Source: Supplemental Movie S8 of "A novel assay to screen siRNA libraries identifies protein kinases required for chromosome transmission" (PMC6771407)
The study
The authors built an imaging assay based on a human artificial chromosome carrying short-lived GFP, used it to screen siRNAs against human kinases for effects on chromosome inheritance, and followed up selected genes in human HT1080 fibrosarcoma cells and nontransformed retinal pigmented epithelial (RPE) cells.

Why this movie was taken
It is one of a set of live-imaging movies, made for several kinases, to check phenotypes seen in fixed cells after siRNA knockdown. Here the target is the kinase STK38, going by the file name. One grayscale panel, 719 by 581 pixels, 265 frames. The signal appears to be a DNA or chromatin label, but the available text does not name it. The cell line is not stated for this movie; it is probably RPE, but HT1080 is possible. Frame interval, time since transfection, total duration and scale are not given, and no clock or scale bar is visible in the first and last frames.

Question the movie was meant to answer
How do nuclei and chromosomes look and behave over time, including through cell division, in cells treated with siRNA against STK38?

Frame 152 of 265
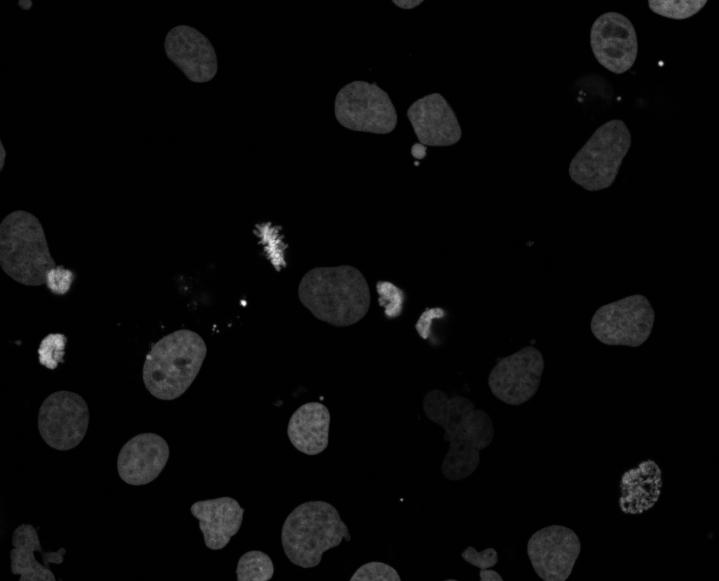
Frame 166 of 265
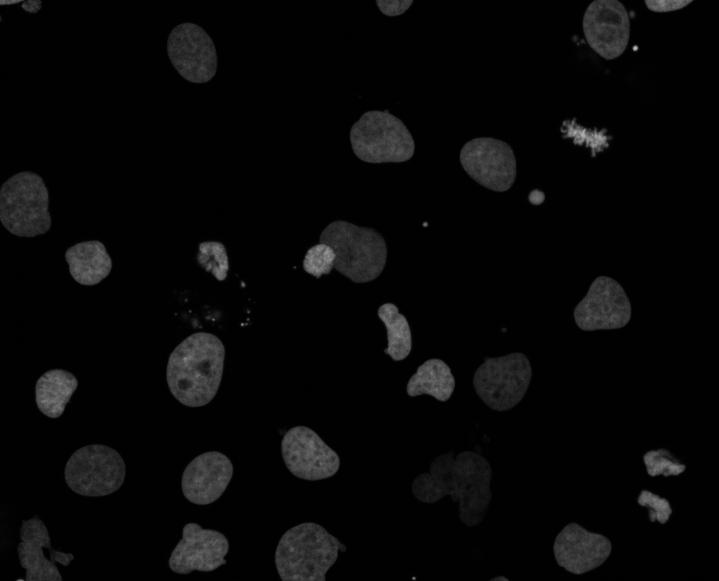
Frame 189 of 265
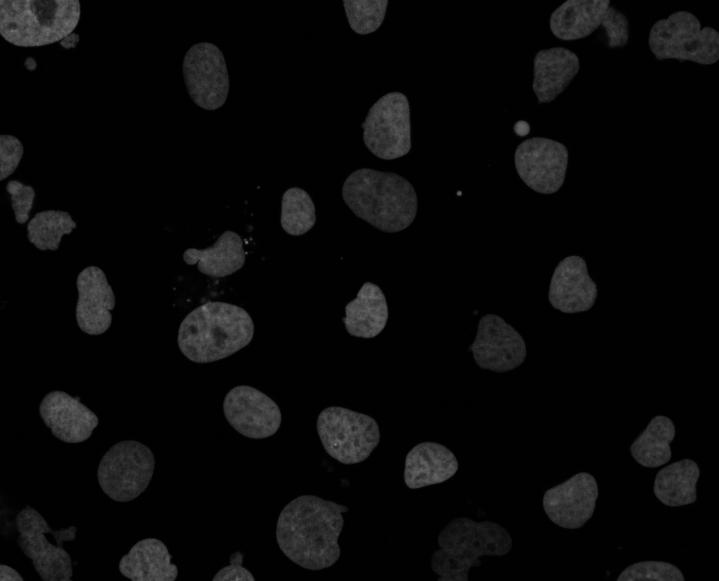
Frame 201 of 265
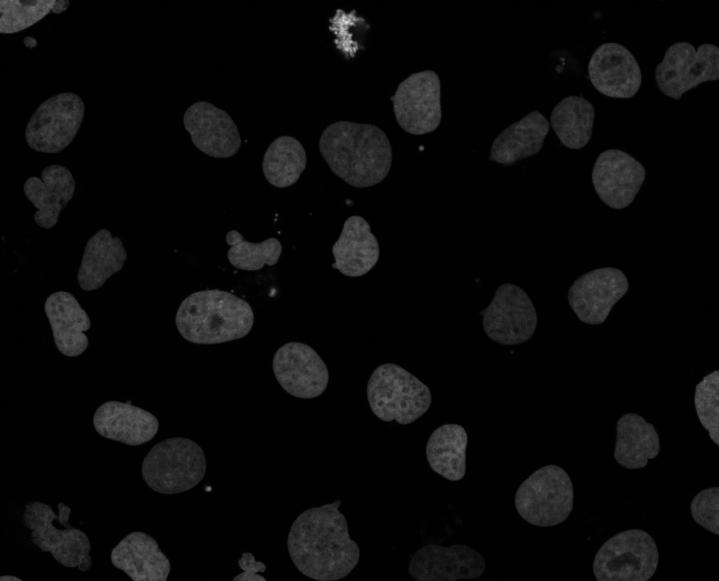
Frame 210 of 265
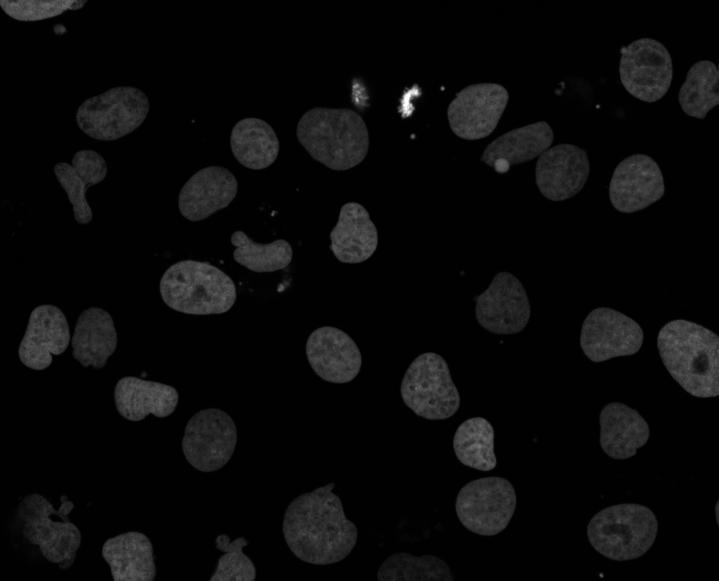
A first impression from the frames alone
Both sisters of one division end with a similar head-and-stalk nuclear shape. Frames: the division shows no error in focus, and one sister is nearly smooth as late as about 201-206, yet it becomes cleft and lobed by 219-224. Both end at 257-265 with a rounded head and a stalked lobe. Inference: late, matching deformation suggests an inherited cause, such as lamina composition, centrosome organisation or chromosome imbalance, that needs time to show. Shared position and similar local forces remain alternatives.

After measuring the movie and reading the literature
Two sister nuclei end with matching stalks
In one pair of sister cells both nuclei end the film as a rounded head on a stalk and are each other's closest match in shape, but they became lobed at different times and a single pair cannot show that the shape was inherited.

Do two sister nuclei in the STK38 film look alike because they inherited something? The decisive tests, with lamin or centrosome labels, matched controls and rescue, cannot be run. The one available test, sisters against neighbours, is mixed.

Lineage and end state. One metaphase plate at the left divides at frames 147-151, and both daughters can be followed to the end. Each finishes as a rounded head with a narrow lobe. In 5 of 5 late frames the sisters are each other's closest contour match among 19-21 isolated nuclei. This is a real resemblance in one pair, although smooth nuclei resemble one another more and the late frames are not independent.

History. The upper sister is cleft from about frame 184-190; the lower is nearly smooth until 205 and clefts at 208-212. At 190-196 the upper is only the lower's 15th closest match, while at 208 they are mutually closest. Likeness therefore comes and goes. The image edge hides part of the upper nucleus from about 242 to 257. The upper daughter was out of focus at 148-150, and a micronucleus-like dot later lies beside the lower, so an error-free division is not established.

Comparison. Of 4 sister pairs followed to age 100 frames, this one is lobed in both, two are mostly smooth in both, and one has a lobed and a smooth daughter. Sisters overall are no closer in solidity than 24 non-sister pairings. That result is driven by the single discordant pair; the other three sister differences are small, which leaves inheritance open. Unrelated nuclei carry knobs or lobes in the same frames, and lobed nuclei are seen in the PINK1, IRAK1 and TRIO films. No matching pair was found in five other films, but the search was sparse and missed the target itself. No STK38-specific claim follows.

Mechanism. Lobes do not point along the line between sisters, which speaks against a bridge. The median DNA-signal ratio is 0.989, against gross imbalance but not against single-chromosome change. Local mechanics, lamina and centrosomes are untested.

Paper and literature. The article reports bridges in fixed cells and lagging chromosomes leading to micronuclei; Figs. 6-8 show no interphase shape or sister analysis. The nearest opened paper describes lobed nuclei after YB-1 knockdown.

Verdict. Most likely ordinary, changeable lobing in two related, nearby cells; inheritance is neither shown nor excluded by one pair chosen for its likeness. Tens of pairs with matched controls would decide it.

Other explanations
1. Inherited cause (lamina, centrosome, chromosome set): about 25%. For: mutual nearest shapes late; 3 of 4 pairs have similar solidity. Against: mother looks smooth at 134, onset is staggered by about 20 frames, 1 of 4 pairs is strongly discordant. Not excluded.
2. Shared outside force or polarity: included in the best explanation. For: both lobes end pointing down the image and the cells stay about 110-140 pixels apart. Against: A's lobe rotated there from -134 degrees in the last 10 frames; displacements over the last 20 frames differ, A (+16,+11), B (+39,-13) pixels.
3. Lasting chromatin bridge: about 3%. For: the paper reports many bridges after STK38 knockdown. Against: lobes do not point along the line between sisters and no thread is seen.
4. Error in this division: about 6%. For: a dot beside B. Against: no similar dot seen with A; B was near-smooth for about 50 frames. Gross DNA imbalance is not seen (median ratio 0.989), but loss of one chromosome could be missed.
5. Tracking or image artefact: about 1%.

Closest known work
PMC4350100 (opened at search terms) is the nearest: YB-1 knockdown gives lobulated nuclei in about 20% of HeLa cells through non-centrosomal microtubules at telophase. Same: lobed nuclei after siRNA. Differs: those arise as nuclei reassemble; here clefts appear tens of frames later. The passages read do not compare sisters over time. Left as new: one sister pair with staggered onset and a similar late shape.
Not opened, abstract openings only: PMC2222239 (yeast nuclear shape across generations), PMC10910297 (lamin A/C loss and shape), PMC8534263 (ZO-2 knockdown, lobed nuclei).
No match found in 8 title-and-abstract searches of open papers.

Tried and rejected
First segmentation returned nothing; replaced. Whole-field low-solidity fractions were not used between conditions: touching nuclei inflate them, and NC scores about as high as STK38, which gives no support to an STK38-specific effect. NC and TAOK1 have 408 frames and uneven brightness, so they are poor controls. Pair D2 merged in tracking; D1, D3, D8 and D9 lost a sister. An object at x 334, y 54, frame 255, which I first counted as a lobed neighbour, looks like a small clustered or overlapping object and is withdrawn. The lobe measure misses A's stalk at 262 and 264, so comparisons rest on the contour measure and on eye. My first draft called inheritance not supported; the late mutual-nearest result makes it undecided.

